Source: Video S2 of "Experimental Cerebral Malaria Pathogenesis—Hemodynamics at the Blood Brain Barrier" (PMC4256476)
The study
The authors image small blood vessels in the brain cortex of living, anaesthetised young CBA/CaJ mice through a craniotomy. They compare mice infected with Plasmodium berghei ANKA (PbA), a model of experimental cerebral malaria, with mice infected with P. yoelii 17XL, which reach high parasite loads without neurological signs, and with uninfected mice.

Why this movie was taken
It is one of the examples used to examine blood flow in cortical postcapillary venules of a PbA-infected mouse, filmed once neurological signs had appeared (day 6–8 of infection). Evans blue, injected into the bloodstream, is shown in red and marks the vessel lumen. Blood cells are not labelled and appear dark against it: leukocytes as dark circles, cells travelling in the bloodstream as dark streaks, distorted because the confocal scan is slow relative to the flow. Single panel, 100 frames, printed clock from 0.00 to 161.37 s (about 1.6 s per frame). Scale bar 20 µm.

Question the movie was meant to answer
How is blood flow distributed across the width of the venule, how do the different blood cells behave in it, and where is the dye found?

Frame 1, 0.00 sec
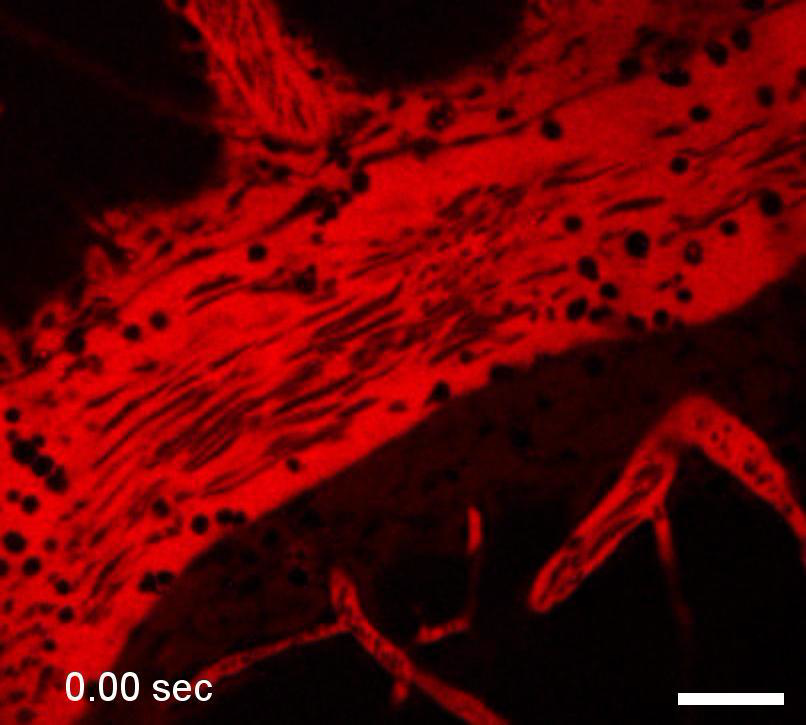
A postcapillary venule, roughly 40–50 µm wide, drains blood from this patch of cortex, and a side branch about 12 µm wide meets it; thinner vessels lie in the tissue nearby. Its endothelium forms part of the blood-brain barrier: tight junctions normally keep plasma proteins in the lumen, including the albumin that carries most Evans blue. Blood normally runs fastest along the axis, where red cells concentrate, and slowest at the wall. In inflamed venules, leukocytes move to this slow margin, then roll and arrest through selectins and integrins. The movie tests how far those adherent cells disturb flow and whether the barrier still holds in a neurologically ill, PbA-infected mouse.

The venule is still perfused but looks inflamed. Cells in its core are drawn into long axial streaks, so they move fast, while many cells near both walls stay round, so they are slow or arrested; later frames must show which. Dye is also present outside the lumen. Beyond a thin dark line that is probably the upper wall, a rim about 10 µm wide runs along the venule and around the branch, dimmer than blood and packed with dark cells. Outside the sharp lower wall, a much dimmer band also holds round dark cells, unlike the black tissue beyond. Both are probably perivascular space holding leaked dye and leukocytes, although out-of-focus light could add to the signal. In experimental cerebral malaria, Evans blue does leak from such venules across the perivascular space [PMC3486917].

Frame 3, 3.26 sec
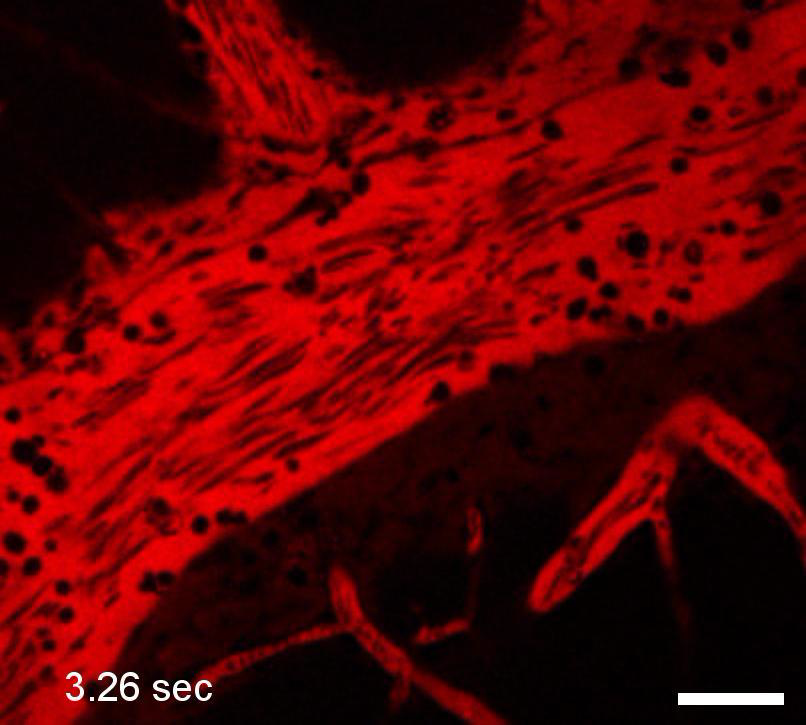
The round cells inside the lumen are firmly arrested rather than rolling. Nearly all of those along both walls keep their places and spacing for 3.3 s, while the streaked cells in the core are completely replaced from frame to frame. Rolling monocytes average about 5–6 µm per second in sick PbA-infected mice [PMC4102563], so these have probably passed the selectin stage and are held by integrins bound to endothelial ICAM-1 or VCAM-1. The dark cells beyond the upper wall line and around the branch are also still, but no blood cells pass among them, so they are probably perivascular rather than adherent in the blood.

Some stationary cells, including a small cluster, seem to sit well inside the lumen among the streaks. A free cell there would be swept away, so they are probably attached to the curved wall just above or below the focal plane. The adherent cells crowd the margin, but flow continues between and past them. Cells also change position in the side branch and some of the thin vessels, so these remain perfused. The dim perivascular band and its dark cells are unchanged, too soon to judge ongoing leakage or migration.

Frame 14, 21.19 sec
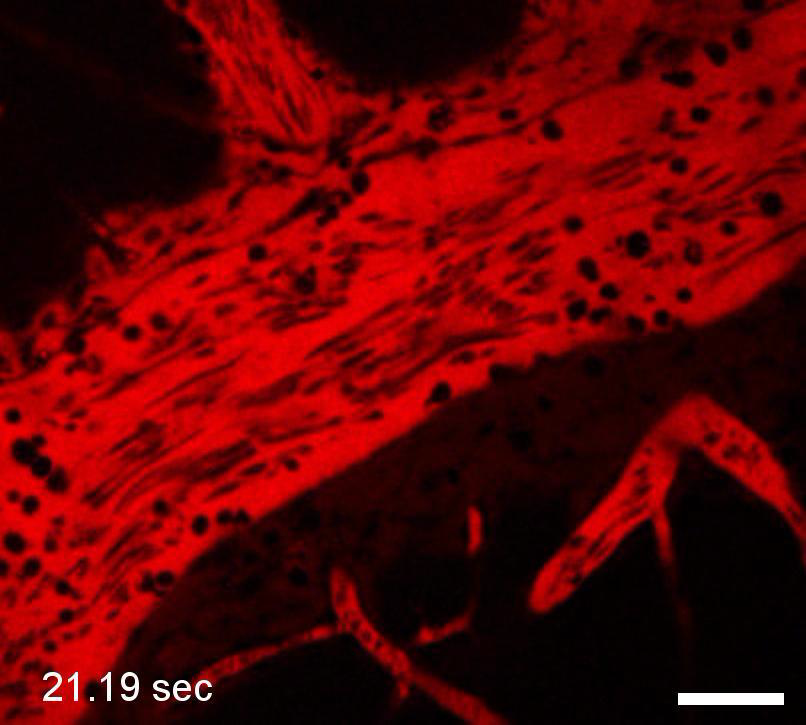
The leukocytes hold their arrest under continuing shear. Nearly every round cell along the walls, and the angular cluster that appears inside the lumen, keeps its place over another 18 s, which supports integrin-mediated arrest over rolling. Arrest does not mean inertness: in a pair on the lower wall near the venule's lower end, one leukocyte is thinning and has begun to push a short process beneath its neighbour, probably the start of spreading or crawling.

The core keeps exchanging its cells, but from about 14 s many streaks are shorter and more separate, especially around the luminal cluster. Flow may have slowed there, though ordinary fluctuation could do the same. Not every dark line is a fast cell: those beside the branch junction persist unchanged, with dimmer dye and motionless cells on their far side, so they are probably the venule's wall seen edge-on.

The perivascular spaces neither brighten nor spread visibly, so any leakage is slow on this timescale or happened earlier.

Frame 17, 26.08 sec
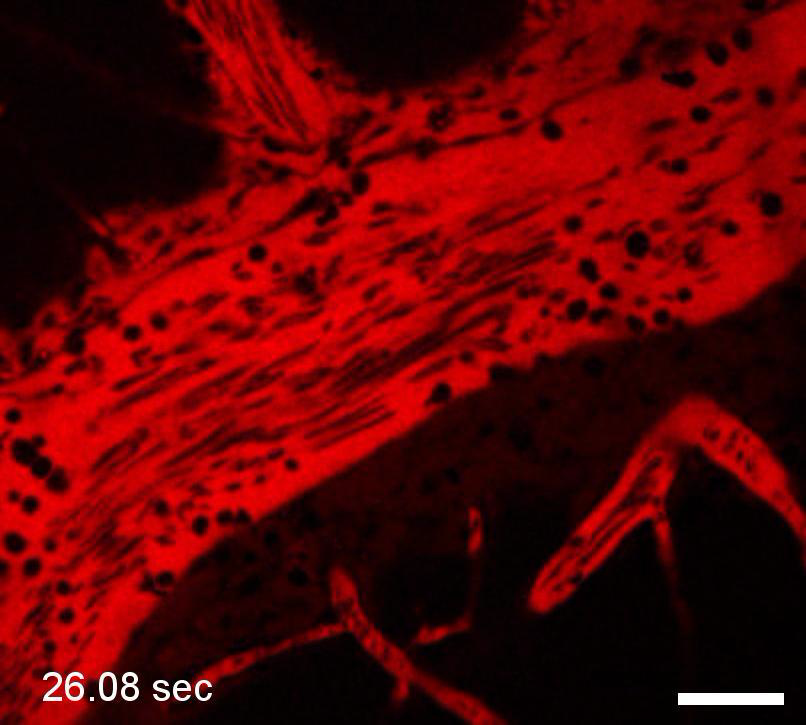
The venule keeps a layered flow, with fast blood in its core and slower blood where cells crowd the wall. Long, bundled streaks again fill the core, especially by 26 s, so the shortening from 14 s was probably ordinary fluctuation rather than a lasting slowdown. Shorter, rounder profiles gather beside the luminal cluster and in a row near the lower wall. Most are replaced within one frame, so they are probably red cells travelling slowly through the low-velocity margin rather than newly adherent leukocytes.

Just inside the upper wall, next to the branch junction, a lane of mostly plasma persists with few passing cells. It is probably the cell-poor layer expected at a wall, where red cells move toward the axis. The branch is separated from this lane by the wall and perivascular cells in this plane, so any opening between them probably lies above or below it.

The arrested leukocytes and the luminal cluster hold their places despite this traffic. The perivascular spaces also show no visible change, so there is still no sign of rapid leakage or migration.

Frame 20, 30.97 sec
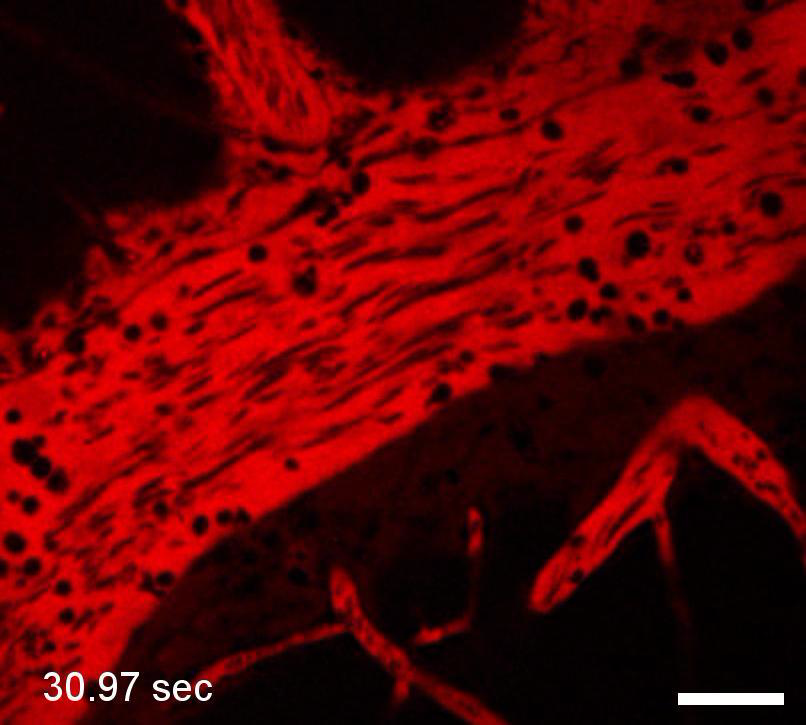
The red-cell supply to this venule fluctuates within seconds while the arrested leukocytes stay put. The plasma lane along the upper wall below the branch junction, still sparse at 27.7 s, carries many separate streaks by 31 s. A second plasma-rich patch, beside the luminal cluster, is broad at 29.3 s and then largely refills. The upper lane is therefore not always empty: red cells probably spread into this marginal layer when more of them arrive, and leave it when supply drops.

Near the lower wall, the row of small profiles disappears by 27.7 s, leaving mostly plasma at that margin, which supports slow passing red cells. One small round cell from that row stays, so it is probably attached; it could be the edge of a leukocyte lying mostly out of focus. Further along the wall, a second small profile sits beside a stationary one at 29.3 and 31 s, possibly a newly caught cell, though two frames cannot establish adhesion.

The perivascular band is unchanged.

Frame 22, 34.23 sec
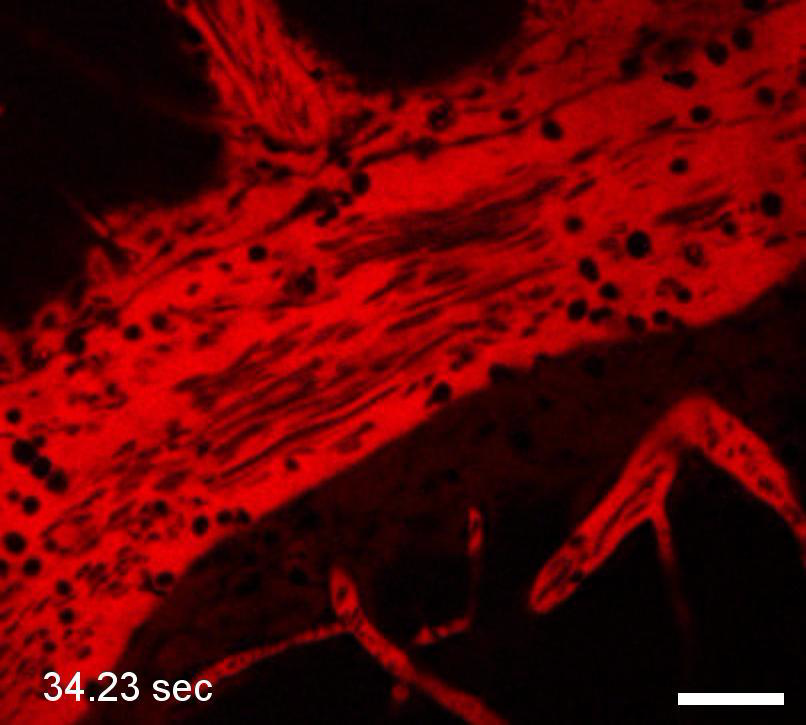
Red cells now travel through the core in dense packets separated by plasma. By 34.2 s, streaks merge into broad dark bands, one just inside the plasma lane near the branch junction and another nearer the lower wall, where separate streaks ran at 31 s. This probably reflects locally higher haematocrit, faster flow or both; one scan per 1.6 s cannot separate them.

The plasma lane is clear again at 32.6 and 34.2 s, in the same place along the upper wall. Its recurrence suggests a marginal, cell-poor layer that fluctuating red-cell supply fills and empties. The dark line bordering it never moves while the blood beside it changes with every scan, which fits a vessel wall rather than a boundary between two streams.

The small round cell near the lower wall remains after slow cells gathered beside it at 32.6 s and left, which strengthens the case for attachment. The other arrested leukocytes hold, and the perivascular band shows no visible change.

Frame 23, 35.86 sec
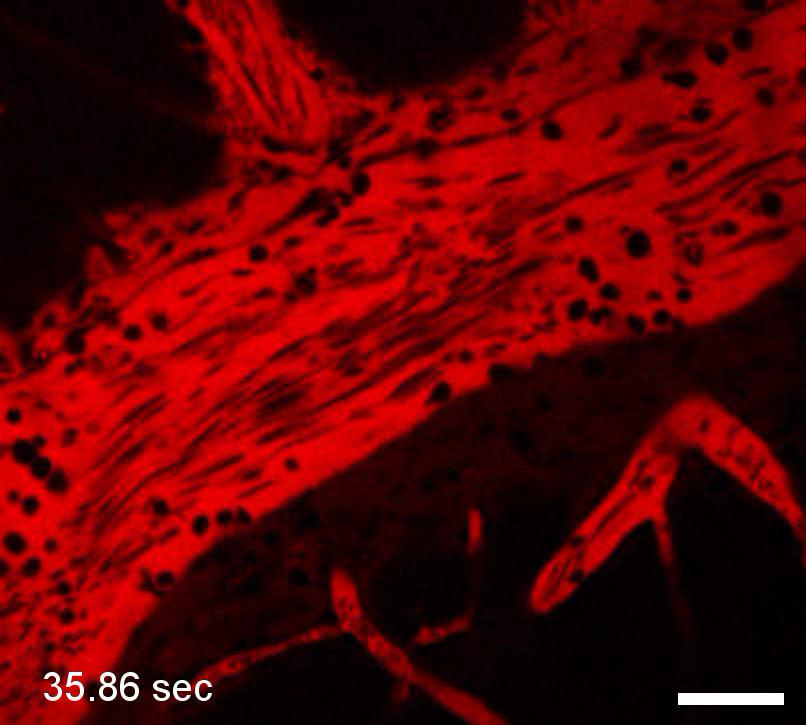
The red-cell packets are passing features of the stream. The broad dark band just inside the plasma lane is gone within one frame, replaced by short, separate streaks, some now inside the lane, while dense streaks fill the middle of the core. This fits uneven red-cell delivery through a continuously perfused lumen. At the far end of the venule, past the luminal cluster, several small rounded profiles near the lower wall have given way to long parallel streaks. Flow there has probably picked up briefly, although different cells entering the focal plane could look similar. A few kinked profiles in the upper core may reflect flow changing while the scan crosses them.

The arrested leukocytes, luminal cluster and small round cell near the lower wall all hold through this exchange. In the forked thin vessel, two dark cells near its blunt end also appear to stay while neighbouring profiles change, so they may be attached. The perivascular band shows no visible change.

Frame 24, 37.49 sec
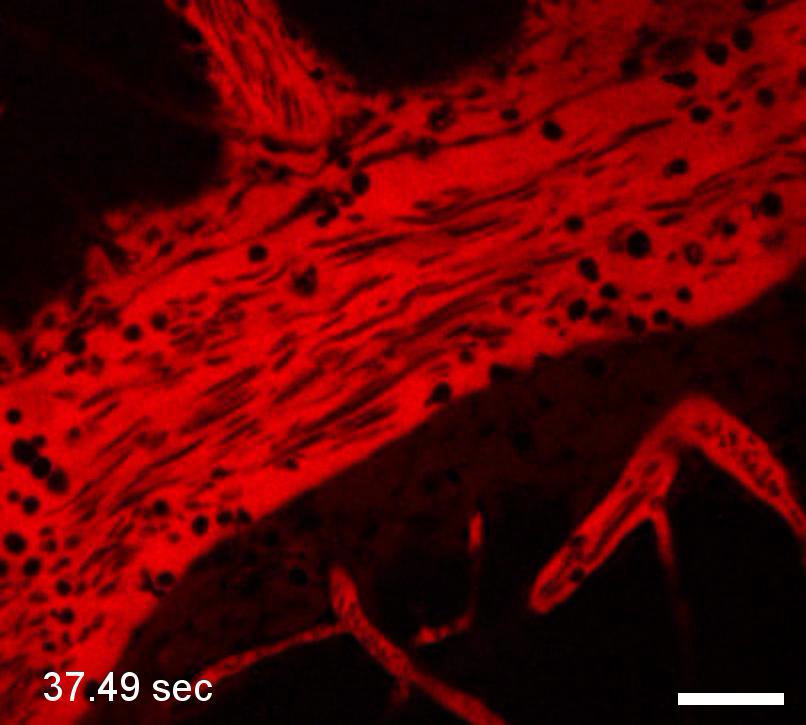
The venule redistributes its red cells across the core again within one frame. The broad dark packet in mid-core gives way to many separate, slightly wavy streaks spread over most of the width, while the plasma lane along the upper wall below the branch junction clears of the few cells that had entered it. Its return in the same place supports a marginal cell-poor layer that is only intermittently filled when red-cell delivery surges.

Short, blunt profiles now gather beside two arrested cells near the upper wall, and more small round ones lie among the adherent cells at the venule's lower end. These are probably red cells slowed near the wall, perhaps by the obstructing leukocytes, but one frame cannot show that they have stuck.

A mottled cell in the upper core stays put while a small profile beside it disappears, so it is probably attached out of plane. The small round cell near the lower wall also holds, though its outline is less distinct. Both dark cells in the forked vessel remain, and the perivascular band is unchanged.

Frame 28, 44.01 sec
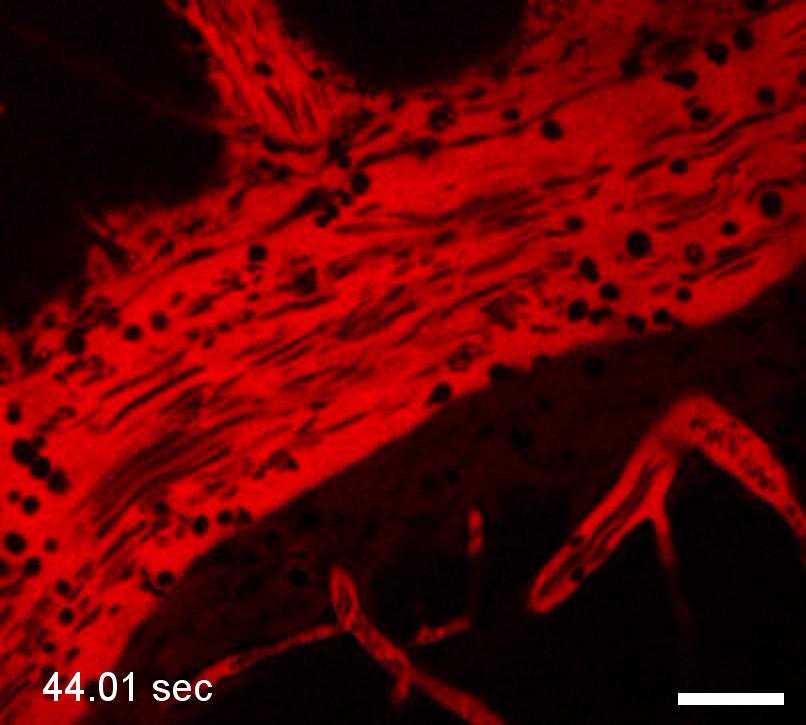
The venule keeps its arrested leukocytes through several complete exchanges of core blood, and most of the small cells that gathered beside them prove to be transient. The blunt profiles next to the two arrested cells near the upper wall are replaced by differently spaced ones, and the small round cells crowding the lower end have thinned by 44 s. This supports red cells slowed around the obstructing leukocytes rather than new capture.

Red-cell supply varies over this interval: core streaks are sparse at 40.8 s, long and continuous at 42.4 s, then mixed, with a dense bundle toward the lower end. The plasma lane stays mostly clear while its core-side border is repeatedly intruded on by passing cells, some rounded or kinked and probably briefly slowed.

The small round cell near the lower wall holds its place, though other profiles now cluster against it. A round cell appears in the side branch at 44 s; one frame cannot establish adhesion. Both dark cells in the forked vessel remain, and the perivascular band is unchanged.

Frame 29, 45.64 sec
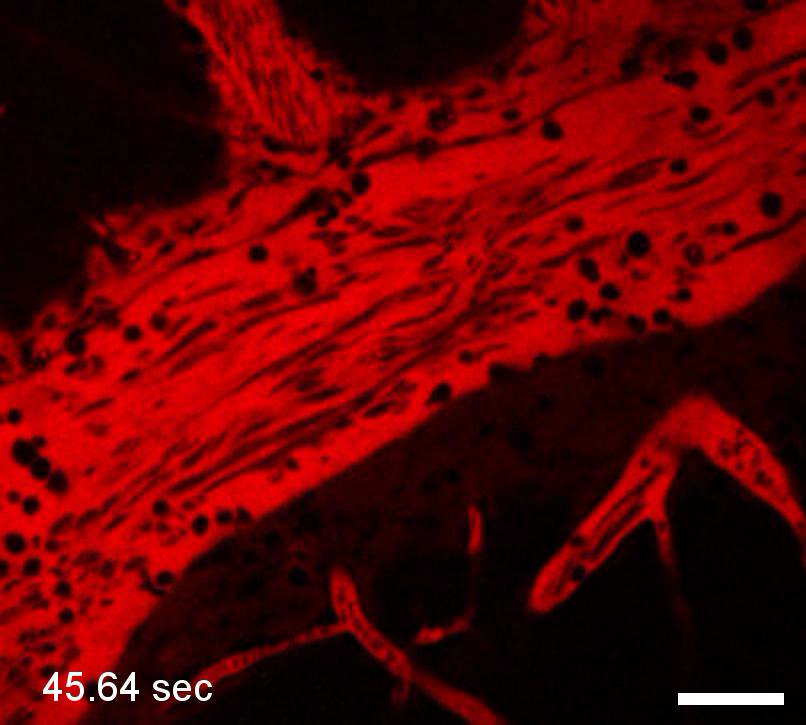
The slow margin of the venule clears in places within one scan while the leukocytes stay anchored. The small profiles strung between the arrested cells near the upper wall are gone, and elongated streaks now run past those cells. Near the lower wall, the profiles pressed against the small round cell have also left, but that cell remains. Its survival through repeated crowding further supports attachment, and the rapid loss of its neighbours fits red cells that were only slowed.

The dense bundle toward the lower end has passed, leaving separate long streaks, while small rounded profiles gather again among the adherent cells there. Red cells probably slow repeatedly as they thread between these leukocytes, so crowding recurs without lasting blockage.

The round cell in the side branch at 44 s is no longer visible among dense streaks, so it was probably passing or only briefly held. The plasma lane stays mostly clear, and the luminal cluster, both dark cells in the forked vessel and the perivascular band show no clear change.

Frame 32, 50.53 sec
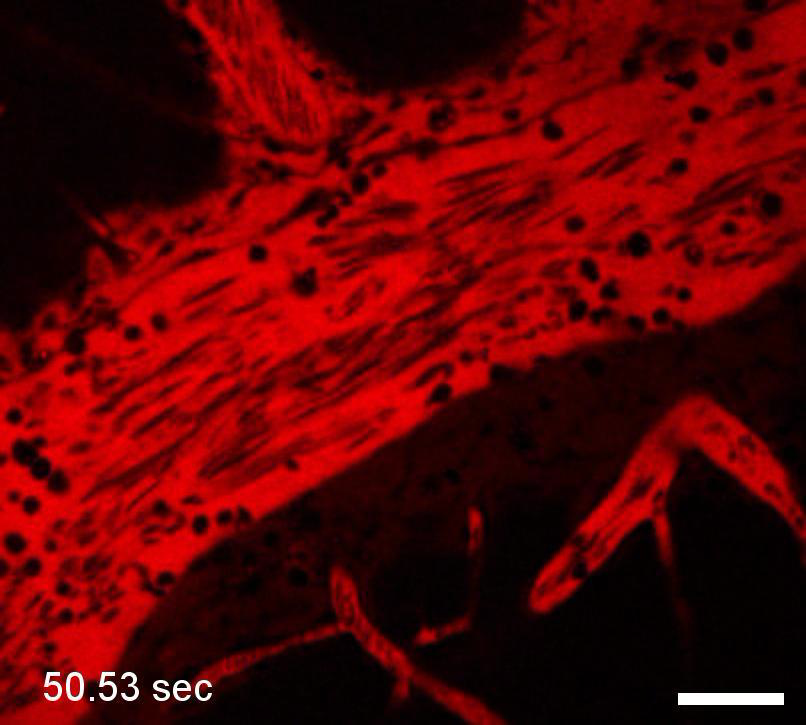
The red-cell column in the core loosens and repacks within about 5 s, while the arrested leukocytes around it stay fixed. A dense bundle forms in the lower core at 47.3 s, breaks into shorter, well-separated profiles at 48.9 s, then gives way to a broad dark band by 50.5 s, with a second bundle along the core-side border of the plasma lane. The shorter profiles could mean a brief dip in speed as well as fewer cells, perhaps a pulse-like fluctuation, but one scan per 1.6 s cannot separate these.

Near the lower wall, a small round cell beside a larger arrested leukocyte keeps its place in every scan of this interval, while another small profile nearby comes and goes. The first is probably attached. At about 2 µm across, it could be a platelet, a red cell or the edge of a leukocyte; without labels, parasitised red cells cannot be told apart.

The luminal cluster holds, though small profiles again thread beside it. The perivascular band is unchanged.

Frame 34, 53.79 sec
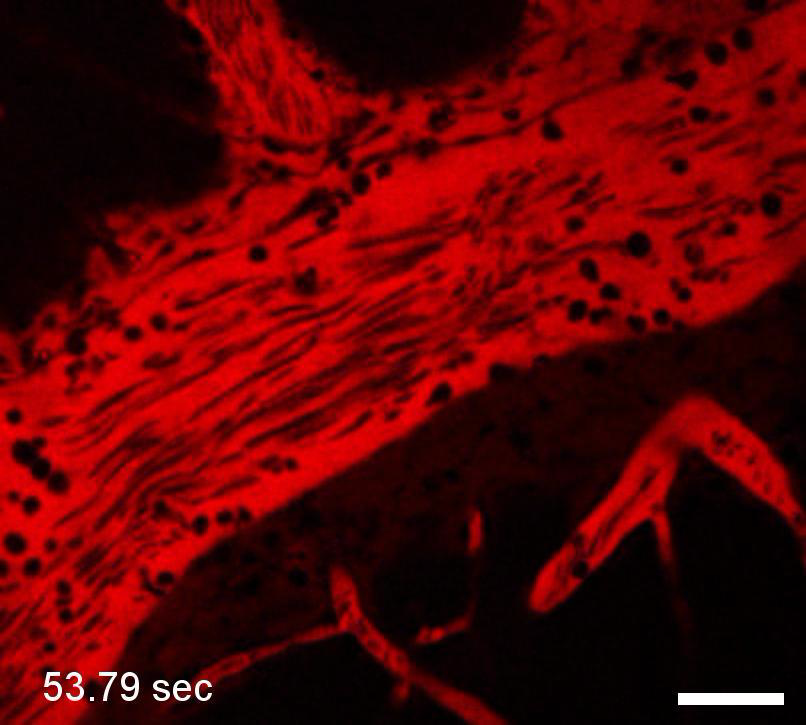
The venule's core returns to ordered flow within about 3 s while its margin stays loaded with arrested leukocytes. At 52.2 s the red cells are mostly short and separate; by 53.8 s they form long, parallel streaks through the middle and lower core, and streaks also replace many of the small rounded profiles at the lower end. Flow there probably changed speed, though altered red-cell supply could contribute. The plasma lane along the upper wall has largely cleared again, exposing a small round cell that has just appeared beside an arrested leukocyte below the branch junction. It moves only about 1 µm over these scans, far slower than the blood, so the wall has probably caught it.

Kinked, crossing profiles appear mid-core near the luminal cluster at 52.2 s and persist in smaller patches. Flow at this scale should be far too viscous for turbulence, so cell motion during the slow scan probably distorts these outlines, although brief deflection around attached cells is possible.

The small round cell near the lower wall holds while new profiles gather beside it, and the mottled cell in the upper core stays. In the forked vessel, the dark cell on one wall is fading while its partner on the other wall stands out more clearly and has shifted by about 1 µm. The perivascular band is unchanged.

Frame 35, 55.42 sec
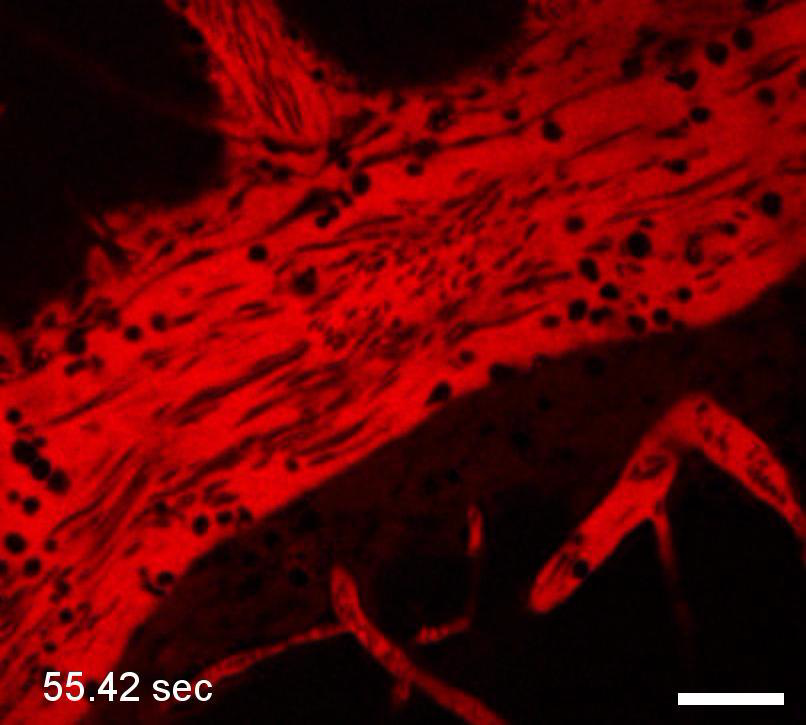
A leukocyte is probably rolling along the upper wall. The small round cell beside the arrested leukocyte below the branch junction jumps about 5 µm between two scans, to a point further along the plasma lane, a speed near 3 µm/s. Monocytes roll at a similar pace in sick PbA-infected mice, about 5–6 µm/s [PMC4102563]. Rolling cells follow the blood, so the step suggests that the venule drains from its lower end toward the luminal cluster.

The ordered core breaks up again within one scan. Its long bundled streaks give way to shorter, separated ones with plasma gaps, and a patch of tiny, kinked fragments spreads through mid-core near the mottled cell. More elongated streaks beside this patch argue against a pause across the whole vessel. Short core profiles could mean slowing, but very fast cells caught in only a few scan lines would also look fragmented, so length alone is not a reliable speed gauge.

The arrested leukocytes stay fixed. Near the lower wall, the small round cell holds as its neighbour leaves, and new profiles gather beside the arrested trio. Another round profile appears beside the luminal cluster, too briefly to judge. The perivascular band is unchanged.

